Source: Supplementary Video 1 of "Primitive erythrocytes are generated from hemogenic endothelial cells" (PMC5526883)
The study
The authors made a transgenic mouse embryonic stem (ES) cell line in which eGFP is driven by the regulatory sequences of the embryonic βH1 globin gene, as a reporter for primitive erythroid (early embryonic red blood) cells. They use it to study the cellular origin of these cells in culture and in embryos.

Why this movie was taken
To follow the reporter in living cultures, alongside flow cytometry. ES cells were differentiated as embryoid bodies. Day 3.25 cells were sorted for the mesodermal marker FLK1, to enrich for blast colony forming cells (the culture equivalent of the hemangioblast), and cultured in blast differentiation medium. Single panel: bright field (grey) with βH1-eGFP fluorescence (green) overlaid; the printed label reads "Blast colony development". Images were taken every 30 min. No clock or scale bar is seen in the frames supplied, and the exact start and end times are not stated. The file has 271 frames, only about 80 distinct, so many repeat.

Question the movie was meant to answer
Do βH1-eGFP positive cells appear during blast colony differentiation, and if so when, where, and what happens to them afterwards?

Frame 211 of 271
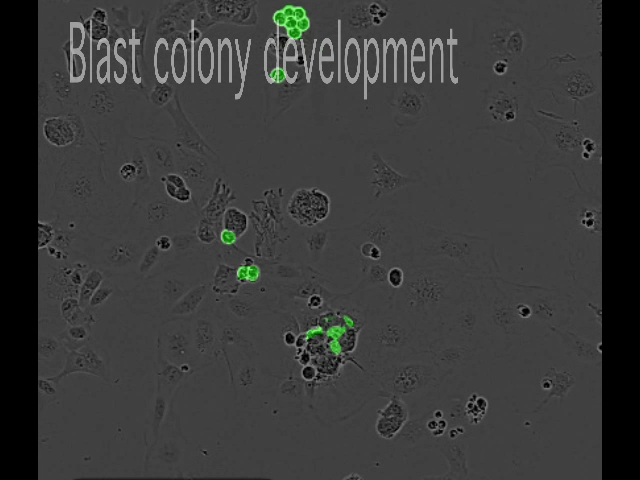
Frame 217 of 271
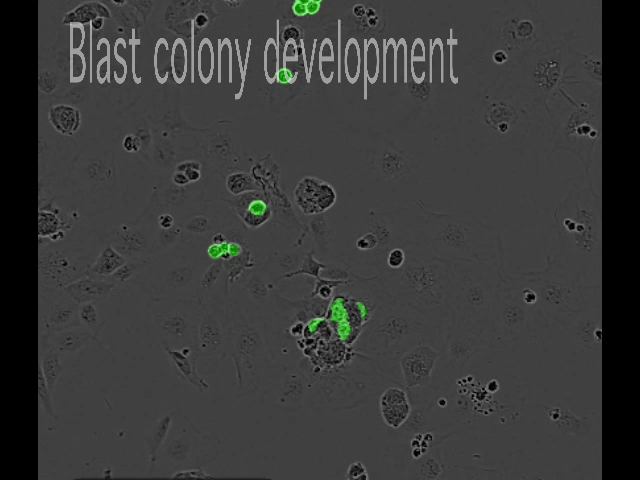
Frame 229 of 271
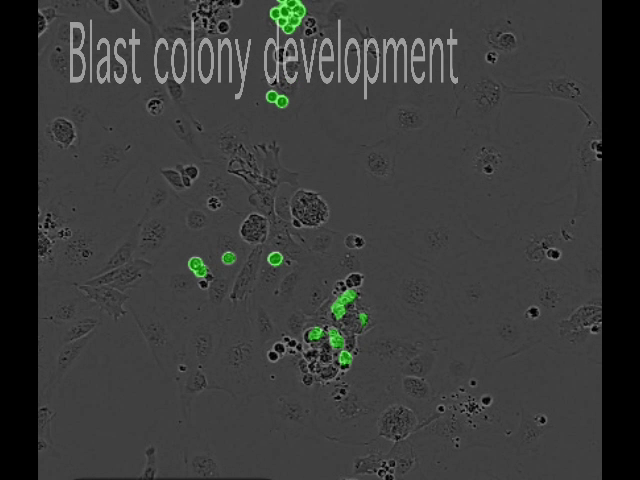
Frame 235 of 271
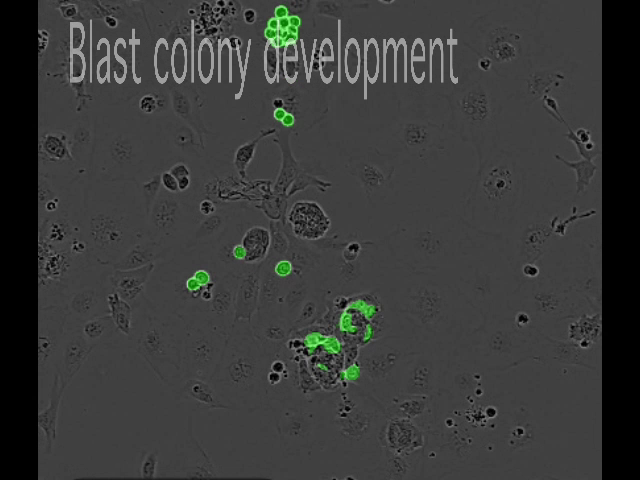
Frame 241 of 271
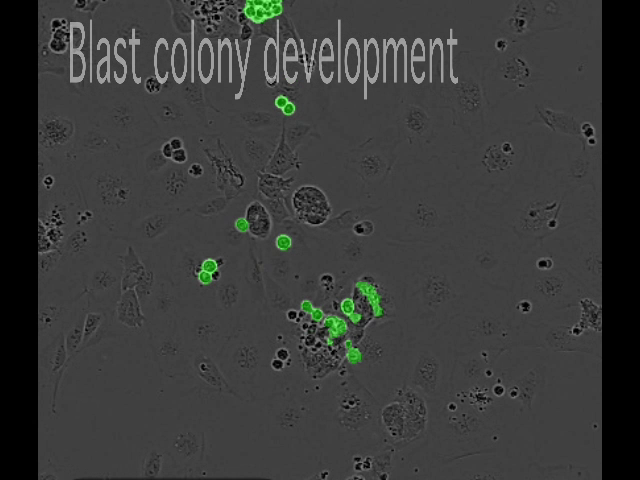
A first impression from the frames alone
ΒH1 activation and cell rounding seem uncoupled: inside the colony eGFP comes on in packed, irregular cells that round up hours later, while isolated cells are round before onset. In the lower colony the first positive cells are irregular patches and stretched arcs moulded against neighbours (178 to 241). The positive material resolves into separate round cells only at about 247 to 259, over one or two image steps in the lower lobe, while positive cells in the detached upper lobe stay irregular to 271. The upper-edge body and the first positive cell of the small group were already round at onset (103, 157). If these are the same cells over time, globin activation need not wait for rounding or release, and rounding does not trigger it. This refines the summary, which grouped 'rounded or tightly packed' cells together. In blast cultures, hematopoietic cells are known to emerge from adherent clusters. Whether these packed cells keep endothelial identity is a guess.

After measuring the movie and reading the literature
Globin reporter lights up before colony cells round
In one blast colony from mouse stem cells, a green reporter for embryonic red blood cells is present for about ten images while the green areas are packed and irregular, and clearly round green cells become common only afterwards, although no single cell could be followed across that gap.

In blast cultures, cells of a compact adherent core loosen and become round blood cells. Does the embryonic globin reporter come on before or after a cell rounds? Two direct tests could not be run: following single cells, and 3D shape. What follows concerns green areas in one colony.

Green first appears inside the phase-dark mass at frame 175 and spreads as patches and arcs to 229. Round cells on green, counted with a bright-field template, were absent in 8 of these 10 images (2 hits in 5538 px). From 235 to 271 they rose 1, 4, 3, 5, 6, 10, 11 (40 hits in 16495 px). Rounding is visible from 241, earlier and more gradual than first written. The detached lobe stayed irregular to the end.

The method finds round cells elsewhere: 0.384 hits per 100 px in the packed upper-edge body from 157 and 0.493 in the small group at 157-217, against 0.036 in the early colony. Laying colony texture over those round cells lowered the score only from 0.465 to 0.320, so overlap by texture does not easily explain the absence. Squeezed cells remain possible.

Several results cut against the first reader. The upper-edge body was not a round cell at onset; it was a lumpy, edge-cut mass that later resolved into round cells. Only one isolated cell was clearly round before turning green, and its group held a spindle-shaped green cell at 187. One colony cell was round when first seen green at 193. General shape measures showed no step. 'Uncoupled' is therefore not supported. GFP-negative round cells beside the colony, up to 8 at 205, show only that rounding is not enough within this film.

The clock is uncertain: Fig. 2c stills match frames 157, 193 and 241, giving about 2.1 h per image, so the delay is roughly 20-24 h. Green area grows seven-fold from 199 to 271, so most late cells are new, and their descent from the packed cells is inferred.

The best reading (0.6) is onset in joined core cells, which or whose daughters round later. Squeezed blood cells are the main rival (0.25); at day 2, 41.3% of green cells already lack TIE2 (Fig. 2b).

The paper already states that green cells emerge from tight clusters, and shows by sorting that a βH1+ TIE2+ fraction has erythroid and endothelial potential (Figs 3, 4). It does not describe shape or delay. What is left is a modest timing detail from one colony and one edge-cut body.

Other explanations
1. The early patches are already separate blood cells, squeezed or overlapping in a 2D view. About 0.25. For: single plane, cells about 12 px, shapes change every image, round cell at 193 then an arc nearby at 211; 41.3% of green cells TIE2-CD41+ at day 2. Against: simple overlay by colony texture does not hide round cells enough (0.465 to 0.320, observed 0.036), and a tight clump in the upper-edge body still scores 0.384. Deformation by squeezing is untested and needs z-stacks.

2. Late round green cells rounded first and switched on afterwards. About 0.15 as the main source, likely a minor one. For: up to 8 GFP-negative round cells by the colony at 205; dim round positive cell at 193. Against: negative round cells remain to 271, and at 241-247 round green cells lie next to or in place of green patches. Some negative round cells may be dying or of another lineage.

3. Display or counting artefact. About 0.05. The green overlay is near saturation (median excess 104-116, 95th percentile 118-120), so onset is a display threshold and brightness cannot be used. Round counts used bright field. Field jumps and the spliced image at 127 break tracking, not shape.

eGFP maturation and the display threshold delay visible onset, which would only strengthen the order.

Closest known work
Nearest: PMC5526883 (source, opened). Same: βH1-eGFP first appears in tight clusters, and a GFP+ fraction keeps TIE2 and endothelial potential, so globin onset before loss of endothelial identity is already its conclusion. Left as new: only a shape count and an approximate delay from 1 colony.

PMC4993433 (opened at search words): EHT joins loss of endothelial identity with a round, non-adherent shape; GFI1 in flat FLK-1+ yolk sac cells, GFI1B in round ones. Differs: transcription factors, not globin.

PMC6234921 (opened at search words): human hemogenic endothelium gives primitive erythrocytes. Differs: no globin reporter or shape order.

PMC7648599 (opened at search words): human blast cultures, 10 min time-lapse of endothelium giving blood. Differs: SOX17/RUNX1C reporters.

PMC3814094 (opened at search words): review; early yolk sac EryP-CFC carry adhesion molecules and lose them E8.5-9.5; ε-globin::H2B-GFP was used for enrichment. Differs: in vivo, no shape order per cell.

PMC5003831 (opened at search words): zebrafish gfi1aa reporter on in hemogenic endothelial cells before they leave. Differs: definitive wave, not globin.

Lancrin et al. 2009 could not be opened.

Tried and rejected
Solidity, aspect and rim brightness of green pieces gave no clean step. Phase correlation gave vertical-only shifts locked on side borders and text; used only as a sign of jitter. Brightness as a measure of build-up was rejected because the overlay saturates. The 30 min step was rejected for this part of the file. The small group at 223-253 was dropped as a control because the template came from it. The contrast with the upper-edge body was rejected.

